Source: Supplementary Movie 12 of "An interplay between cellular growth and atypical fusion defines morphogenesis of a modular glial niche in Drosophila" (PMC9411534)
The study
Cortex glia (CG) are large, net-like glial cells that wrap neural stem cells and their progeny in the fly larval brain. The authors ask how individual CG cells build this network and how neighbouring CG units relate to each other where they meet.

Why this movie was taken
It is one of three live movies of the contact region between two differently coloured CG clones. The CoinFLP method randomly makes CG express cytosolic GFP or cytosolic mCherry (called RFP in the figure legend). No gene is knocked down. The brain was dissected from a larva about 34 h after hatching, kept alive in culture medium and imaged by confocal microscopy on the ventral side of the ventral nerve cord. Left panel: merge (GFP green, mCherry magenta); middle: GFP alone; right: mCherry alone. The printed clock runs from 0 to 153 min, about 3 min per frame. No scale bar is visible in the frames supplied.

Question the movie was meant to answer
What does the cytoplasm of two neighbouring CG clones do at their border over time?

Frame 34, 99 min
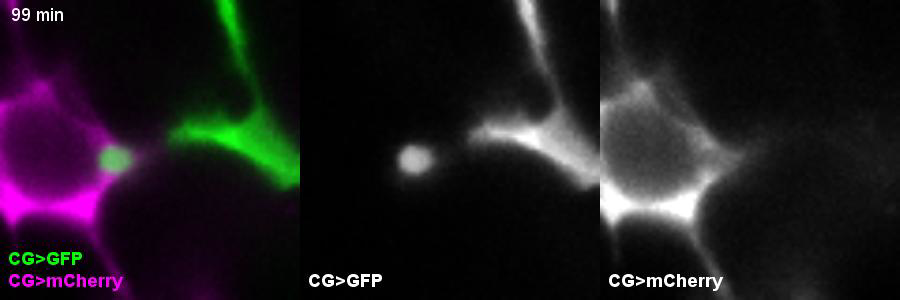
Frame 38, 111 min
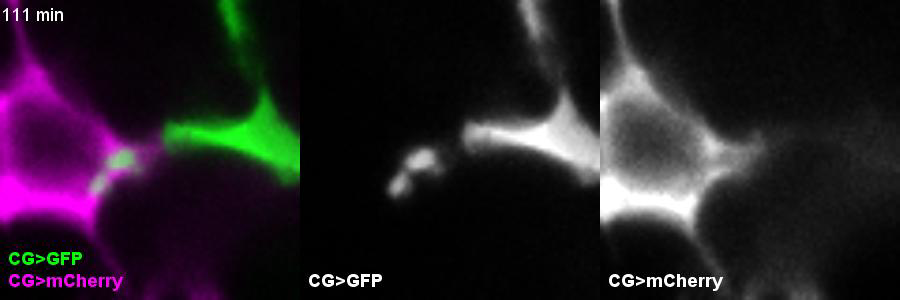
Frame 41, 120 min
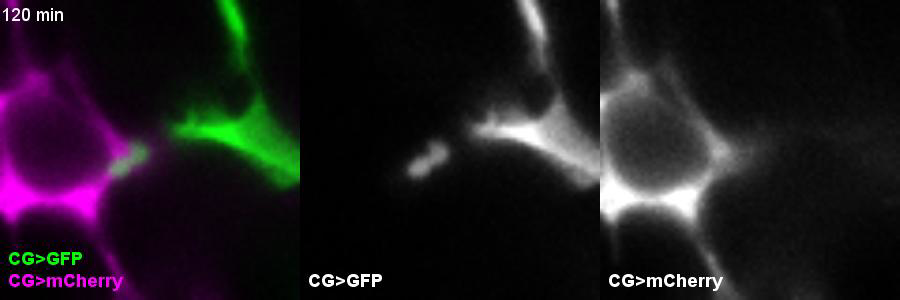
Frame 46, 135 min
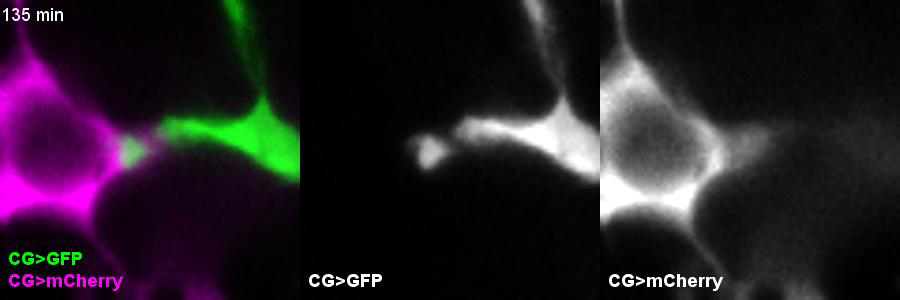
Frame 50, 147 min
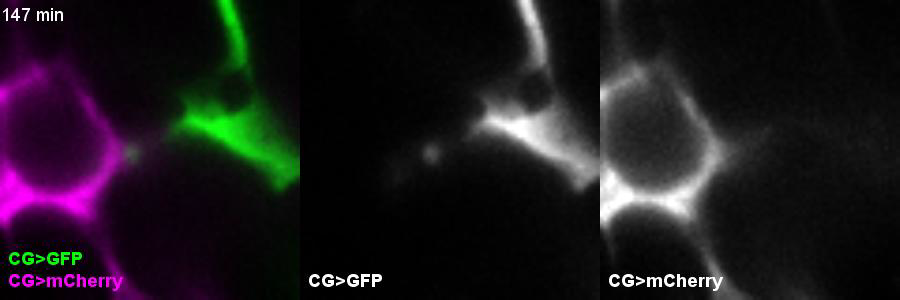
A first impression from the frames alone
The isolated GFP material could be a piece bitten off and digested by the neighbouring glial cell. Seen: from 99 min GFP beads usually show no link to the arm, yet change shape (117, 120, 135 min) and end weaker than earlier, while the GFP arm stays bright. A faint thread at 138 min favours a fine neck. Established: GFP is dimmed by acid, whereas mCherry tolerates it, and glia can engulf cell fragments. Inference: the GFP loss, earlier read as withdrawal, could instead be quenching or breakdown of a pinched-off fragment. Piecemeal engulfment between living glia of the same type would be unexpected here. Cytoplasm draining through a hidden neck, and focal changes, remain simpler explanations.

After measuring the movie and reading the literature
Isolated glial beads: thinning probe, not proven bites
Green beads that look cut off inside a neighbouring glial cell brighten and fade with what appears to be a 23-minute focus cycle while also shrinking and losing a visible link to their parent arm, which fits a withdrawing probe better than a digested fragment but does not settle whether it was pinched off.

Tests that would decide between a cut fragment and an attached probe (full stacks, membrane marker, bleaching the arm, acid or lysosome marker) cannot be run on this file. One that could be run, a focus-matched count of visible links, came out against my first reading.

Where two cortex glial clones meet, a GFP arm sends a branched process into its mCherry neighbour. From 99 min mostly beads are seen, apart from the arm. The first reader asked whether they had been bitten off and digested.

The loss of visible link is real in the displayed plane. A path above blur is found in 21 of 26 frames before 99 min but in 2 of 19 after; at comparable focus peaks it is 11 of 11 against 1 of 5. In focus troughs no frame is linked at either time, so those gaps are uninformative. Links above blur return at 138 and, more weakly, 153 min. A neck too thin to resolve and a true cut both fit.

The dimming is different. It reverses: bead peak is 111 at 102 min, 246 at 117, 78 at 123, 195 at 135. In the last 19 frames it follows three same-field focus proxies, with absolute r 0.73 to 0.89. A second field, the Movie 13 file, cycles in phase with this one (r 0.85 at zero lag), which suggests a shared instrument rhythm. That second field predicts the beads only weakly late (r 0.55 to 0.64) and not at all earlier, so focus cycling is inferred, not measured.

Under the swings there is net loss. Bead area near focus peaks falls from 2633 px at 27 min to about 1250 at 114-138 min. Brightness relative to the arm falls as well, though less, until the last frames. Shrinkage or withdrawal fits best; early saturation and a drifting plane weaken the test. Sealed digestion would not be expected to recover twice.

In the Movie 13 file an mCherry blob separates and rejoins at 3-12 min; the Movie 14 file shows the same by eye. Apparent detachment can thus be temporary in these two movies.

The paper already describes such protrusions as probing and 'tunnelling into the reciprocal cells'. Its Fig. 7b shows this recording to 42 min, labelled Movie 13 and ALH48. Its Discussion raises severing of fused cells, not engulfment. What is left is one contact that shrinks and loses its visible link later.

Verdict: probing protrusion with a thinning neck, about 68%; true pinch-off without digestion, about 15%; engulfment and digestion, about 6%.

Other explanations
1. Real pinch-off, with or without re-fusion, no digestion shown: about 15%. For: 1 of 5 late against 11 of 11 early focus-peak frames linked. Against: threads at 138 and 153 min; a thin neck could be unresolved.
2. Pinch-off followed by engulfment and acid quenching or digestion: about 6%. For: the same loss of link; net GFP loss with a steady arm; mean bead-to-arm ratio falls. Against: repeated recovery (111 to 246, 78 to 195); size falls more than peak; beads keep changing shape. No marker tests acid or lysosomes.
3. Plane change alone, no shrinkage: about 8%. For: out-of-focus glow at focus peaks also declines, so the mean plane may drift. Against: late link loss and area loss persist at comparable mCherry level.
4. GFP leaking into the mCherry cell by fusion: about 3%. No diffuse spread seen by eye; not measured.
Bleaching alone: unlikely, since the arm does not fall, with the saturation caveat.

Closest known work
Nearest: PMC9411534 (opened): same recording, read as probing; what is left is the late loss of visible link and shrinkage after its last still (42 min), at one contact.
PMC5880883 (passages opened): neuronal spinules in the fly, with double-membrane vesicles thought to pinch off. Same: beaded protrusions into a neighbour. Differs: neurons, fixed EM.
PMC13079925 (passages opened): fly border cells nibble living nurse cells via Draper and Rac. Differs: ovary, different cell types.
PMC8079151 (passages opened): worm glia engulf fragments of a living neuron.
PMC9592609 (passages opened): astrocytes clear dead microglia; microglia hardly take up debris of their own kind in vivo.
PMC6695441 (abstract only): normal tissue cells can be phagocytic.

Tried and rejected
My first draft said the apparent isolation came largely from focus cycling. The focus-matched link count went against that, and the claim is withdrawn: focus explains the swings in late brightness, not the loss of link. Also set aside: a failed statistics run (rerun as); image matching of late to early frames, good only for frames 34-40; mCherry inside/outside the bead (0.92-1.26), too confounded to test mixing; the automatic count of detached blobs in the Movie 13 file (17 of 52 frames), because not every object was checked by eye. In a check the brightest bead was used, in a check the nearest one, so link scores differ slightly. Circular shifts of a periodic signal give a lowest possible rank of 1 in 19, so they are weak evidence. Literature searches 20, 21, 26, 31, 32 and 37 found no paper on cortex glia biting cortex glia, within open titles and abstracts only.

